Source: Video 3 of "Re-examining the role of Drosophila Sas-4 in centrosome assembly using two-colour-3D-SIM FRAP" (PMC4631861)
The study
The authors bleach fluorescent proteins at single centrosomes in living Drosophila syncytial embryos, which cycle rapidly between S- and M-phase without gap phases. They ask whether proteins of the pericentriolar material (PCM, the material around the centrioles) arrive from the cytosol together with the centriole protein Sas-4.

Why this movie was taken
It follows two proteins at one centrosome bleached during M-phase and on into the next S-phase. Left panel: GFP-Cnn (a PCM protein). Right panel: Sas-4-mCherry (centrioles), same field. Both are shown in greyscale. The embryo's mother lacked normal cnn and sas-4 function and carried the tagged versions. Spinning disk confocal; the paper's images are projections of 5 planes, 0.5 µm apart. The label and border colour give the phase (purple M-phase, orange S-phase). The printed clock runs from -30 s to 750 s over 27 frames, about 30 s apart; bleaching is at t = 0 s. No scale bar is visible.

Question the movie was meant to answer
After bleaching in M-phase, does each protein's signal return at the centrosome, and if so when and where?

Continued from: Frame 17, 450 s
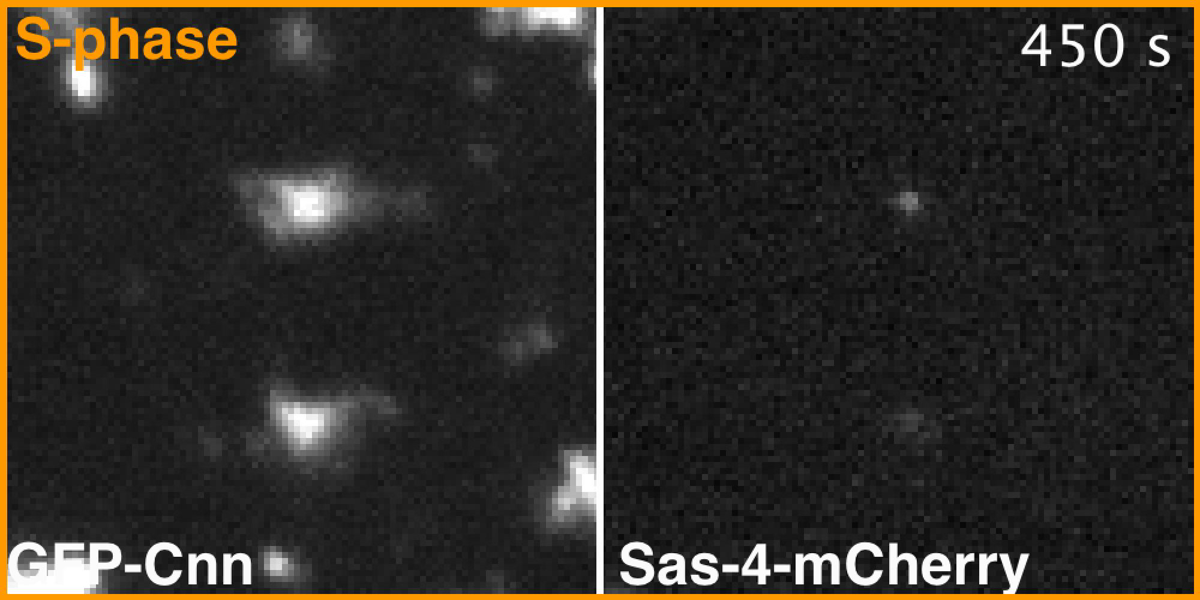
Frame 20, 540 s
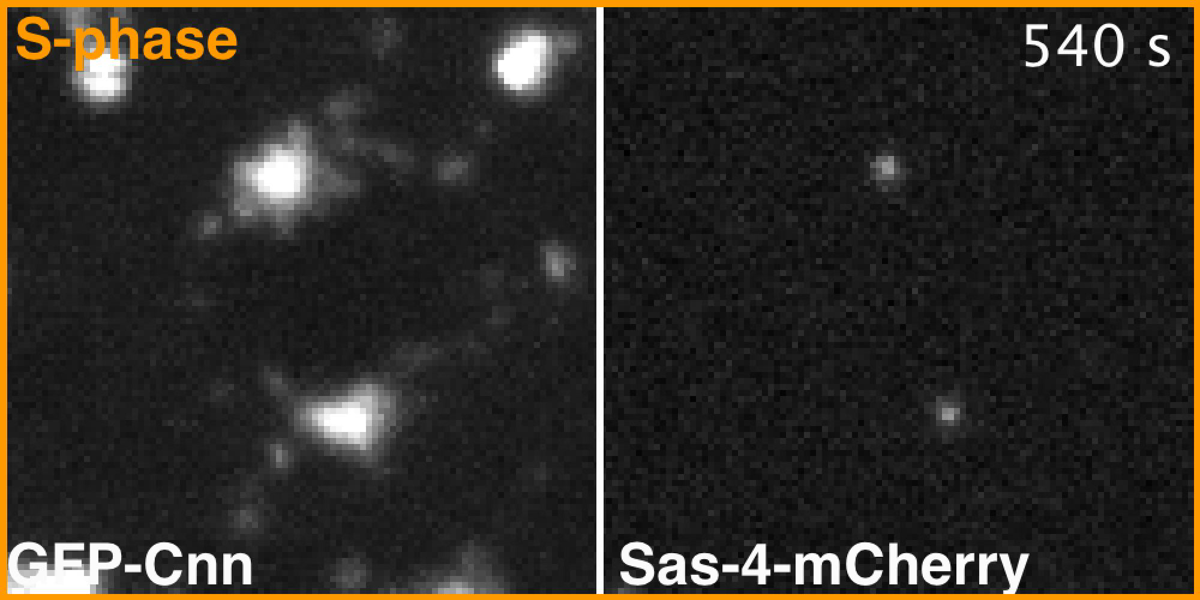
Both daughter centrosomes continue to gain Sas-4 in S-phase. The weaker spot recovers by 480 s, so its faintness at 450 s was probably focus, and by 540 s both spots are compact, brighter and nearly equal, each within its Cnn core. This similar, delayed return fits a new daughter centriole growing beside each old one. It need not all be permanent: other work in these embryos suggests that some excess Sas-4 is recruited in S-phase and lost again in mitosis, beside the pool built stably into daughters (PMC4046630). The absence of recovery in M-phase does not rule out such an S-phase pool, and mother and daughter are unresolved here.

Cnn also keeps building up: both cores end larger and brighter, despite a brief dip in one at 510 s, while Sas-4 stays confined to its spots. One scaffold extends a long, straight Cnn tail by 510 s, which breaks into faint beads by 540 s as small pieces lie off its opposite side. The other develops several arms. Microtubules are probably drawing Cnn outward, so new incorporation must be outpacing this loss. The centrosomes separate slightly farther, mostly between 480 and 510 s, as their axis rotates.

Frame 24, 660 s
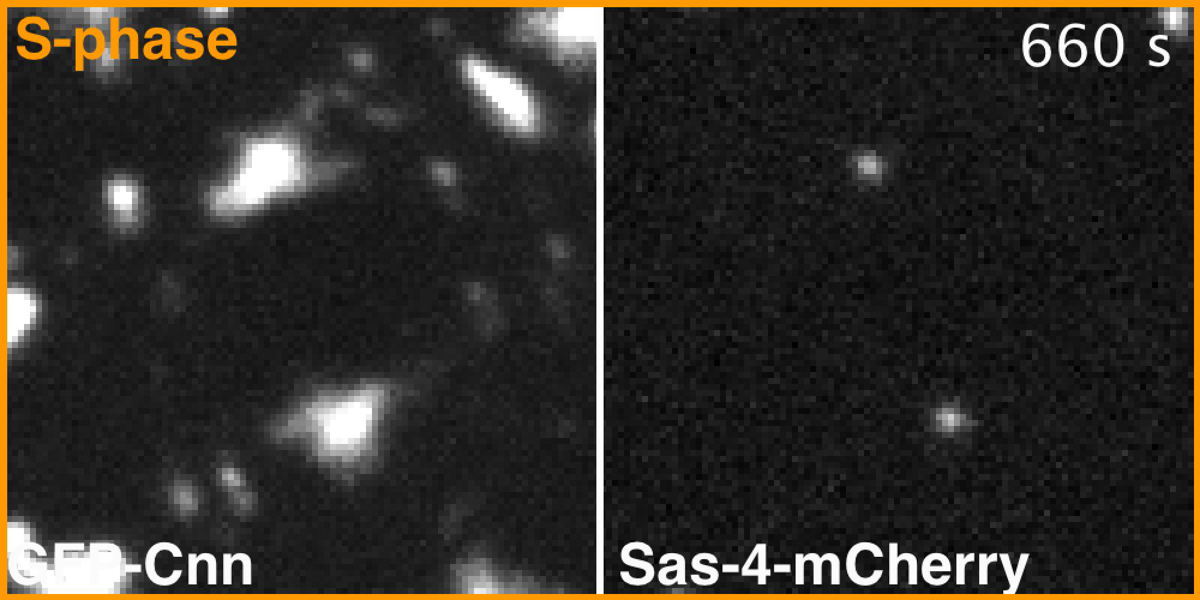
Both centrosomes keep growing and shedding PCM in S-phase, while Sas-4 stays confined to the centrioles and keeps rising. Each Sas-4 spot brightens over these two minutes, by roughly a third to a half on average, with no sign of a plateau. Daughter centrioles are therefore probably still taking on Sas-4, perhaps together with a looser S-phase pool. The Cnn cores enlarge too, one stretching toward one side, so fresh Cnn is probably still arriving faster than pieces leave.

One scaffold gives a likely shedding sequence: an arm carries a bright bead at 570 s, a particle lies free at 600 s while another bead sits at the scaffold edge, and two detached particles are present by 630 s and remain at 660 s. At 30 s intervals the identity of each particle is not certain. None has detectable Sas-4, so Cnn can leave without the centriole protein, probably along microtubules.

Separation has largely stalled, fluctuating with little net gain. An unbleached centrosome with a Sas-4 spot enters at the edge. A bright Cnn body nearby stretches into a rod but lacks Sas-4, so it is probably a large fragment, perhaps pulled by microtubules.

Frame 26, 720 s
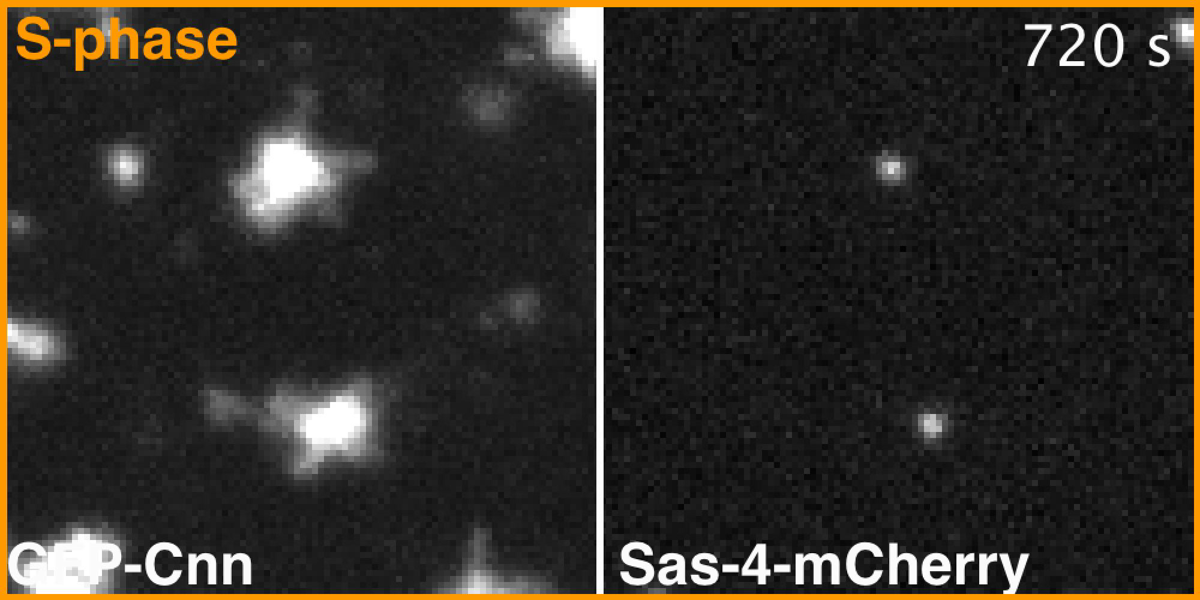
Both centrosomes keep remodelling their PCM in S-phase, and Sas-4 continues to edge upward. The two Sas-4 spots stay compact and similarly bright, each slightly brighter than at 660 s but flickering from frame to frame, so this minute alone cannot show whether incorporation is slowing. Their spacing is nearly unchanged, though their axis rotates.

One Cnn scaffold changes from a tapered wedge into a broader, star-like body with several short arms, suggesting that it is being drawn out in several directions, probably along microtubules. The other lengthens a beaded arm by 690 s; by 720 s a faint lump lies at its tip, joined by only a thin, weak neck, probably a fragment about to detach. Its opposite arm has meanwhile faded.

Shed material does not seem to persist as centrosomes do. The rod-shaped Cnn body shortens, then leaves only a faint patch at most, and the two particles near the second scaffold disappear. They may be dissolving without a centriole to sustain them, but another particle dims and rebrightens, so loss of focus is equally possible.

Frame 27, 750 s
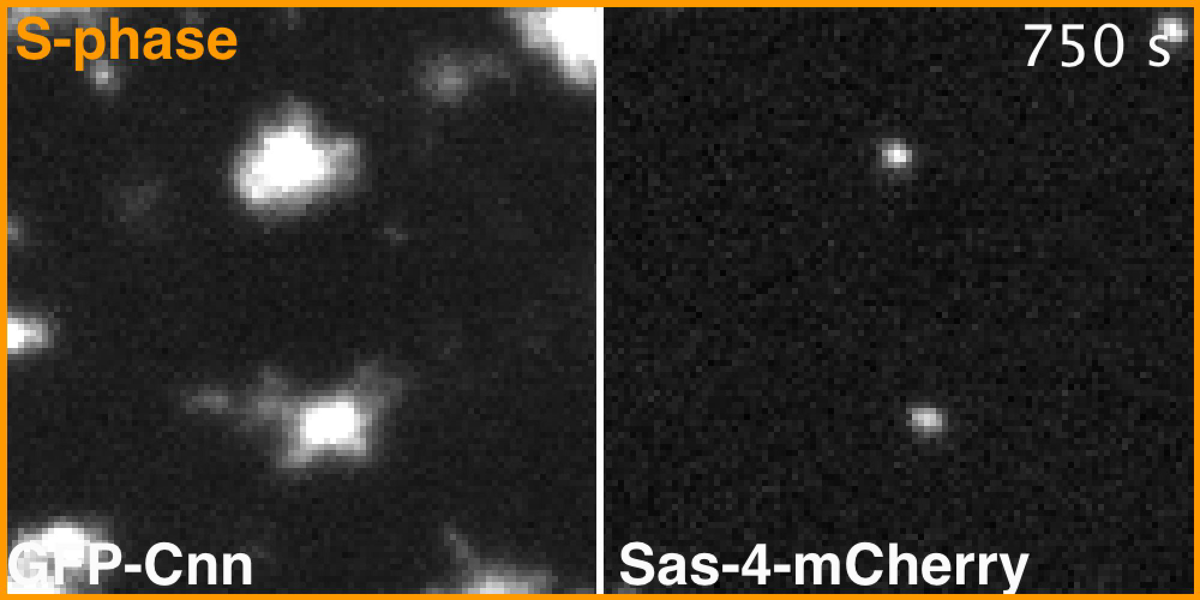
Both centrosomes end the movie in S-phase with bright Cnn scaffolds around compact Sas-4 spots. One scaffold's star shape has become more compact with blunter arms, so its extensions are short-lived. The other reaches out on one side, while the lump beyond its opposite arm has become a fainter, elongated streak lying slightly farther out. This supports the impending detachment noted at 720 s, though weak Cnn may still link it to the arm. A bright Cnn particle has left its former position; it may have moved or dimmed.

Both Sas-4 spots are at their brightest since the bleach, each at about two-thirds of the pre-bleach signal or a little less. The rise has continued since 330 s with only small dips, so the movie ends before any plateau. In other work Sas-4 levels off only shortly before the next mitosis (PMC4046630), so this centriole cycle is probably unfinished. The spacing of the pair barely changes.

Overall, Cnn began returning in M-phase near the centre and extended outward in arms and fragments mainly in S-phase, whereas Sas-4 returned convincingly only in S-phase and stayed at the centrioles. This argues against joint delivery in a fixed complex and fits Sas-4 joining new daughter centrioles, although mother and daughter were never resolved, an S-phase pool around old centrioles could contribute, and a weak or transient Sas-4 pool could escape detection.

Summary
A centrosome here consists of centrioles containing Sas-4 surrounded by a Cnn scaffold that supports the PCM. Before bleaching (-30 s, M-phase), one compact Sas-4 spot lay within a large Cnn mass. Bleaching removed both signals at 0 s. Cnn reappeared faintly at 30 s and rose steadily through M-phase, brightest at the centre and without measurable widening, as unbleached Cnn joined from the cytosol, while Sas-4 stayed at no more than a few percent of its pre-bleach level. By 240 s, in S-phase, the scaffold had elongated; it resolved into two peaks at 270 s and split by 300–330 s. The unbleached neighbour's Sas-4 resolved into two spots over the same period (210–270 s), so centriole disengagement at mitotic exit probably explains the split. Sas-4 was hinted at in both bodies at 330 s, was clear from 360 s and formed compact, similar spots by 540 s. These probably mark new daughter centrioles, and they kept brightening to 750 s without a plateau. Meanwhile both Cnn scaffolds grew brighter, extended short-lived arms and shed particles, so incorporation probably outpaced loss. Separation largely stalled after about 510–540 s.

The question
Yes, both signals return, but at different times and places. Cnn returns within M-phase (faint at 30 s, clear by 60 s), strongest centrally, and continues through S-phase, when it visibly extends outward. Sas-4 shows no convincing return through M-phase or at 240–300 s; it returns in S-phase (tentative at 330 s, clear from 360 s), confined to centriolar spots that reach at most about two-thirds of the pre-bleach signal by 750 s. In the companion movie of a centrosome bleached in S-phase, Sas-4 is back within about 60 s, so cell-cycle phase, not time since bleaching, sets its return. The movie answers when clearly and where partly: mother and daughter centrioles are unresolved, so incorporation into daughters is inferred, and other work suggests an extra S-phase Sas-4 pool that is lost in mitosis (PMC4046630). One centrosome argues against equal co-delivery, but cannot exclude a weak or transient Sas-4 pool.

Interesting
1. Cnn leaves without detectable Sas-4: a long trail appears to shed a patch at 390–420 s, and beads probably become free particles at 570–660 s. Shedding is fairly certain, though 30 s intervals blur particle identity. In other work colchicine strongly blocks Cnn's outward spread and loss from the edge but not its central entry (PMC3988887); microtubules are not seen here. Test by imaging faster with a microtubule marker, and by asking whether Sas-4 still stays put when shedding is blocked.

2. Some Cnn bodies fade away from centrosomes, notably the rod and two particles by 720 s. Scaffold may need a centriole to persist. Confidence is low because focus could explain it. Test by tracking photoconverted fragments in deeper z-stacks, and by ablating centrioles inside intact PCM.

3. The two centrosomes regain Sas-4 at similar times and reach similar brightness (540–750 s), although one inherits the older centriole. Daughter assembly may be timed by a shared cytoplasmic signal. This may not be general: in the companion Spd-2 movie one centrosome's Sas-4 is about twice as bright as the other's at 480–540 s, and the gap narrows by 750 s. Focus or centriole age could cause that lead. Confidence is moderate for the similarity here, low for the cause. Test by quantifying many pairs with an age marker, and by perturbing Plk4 or Cdk activity.

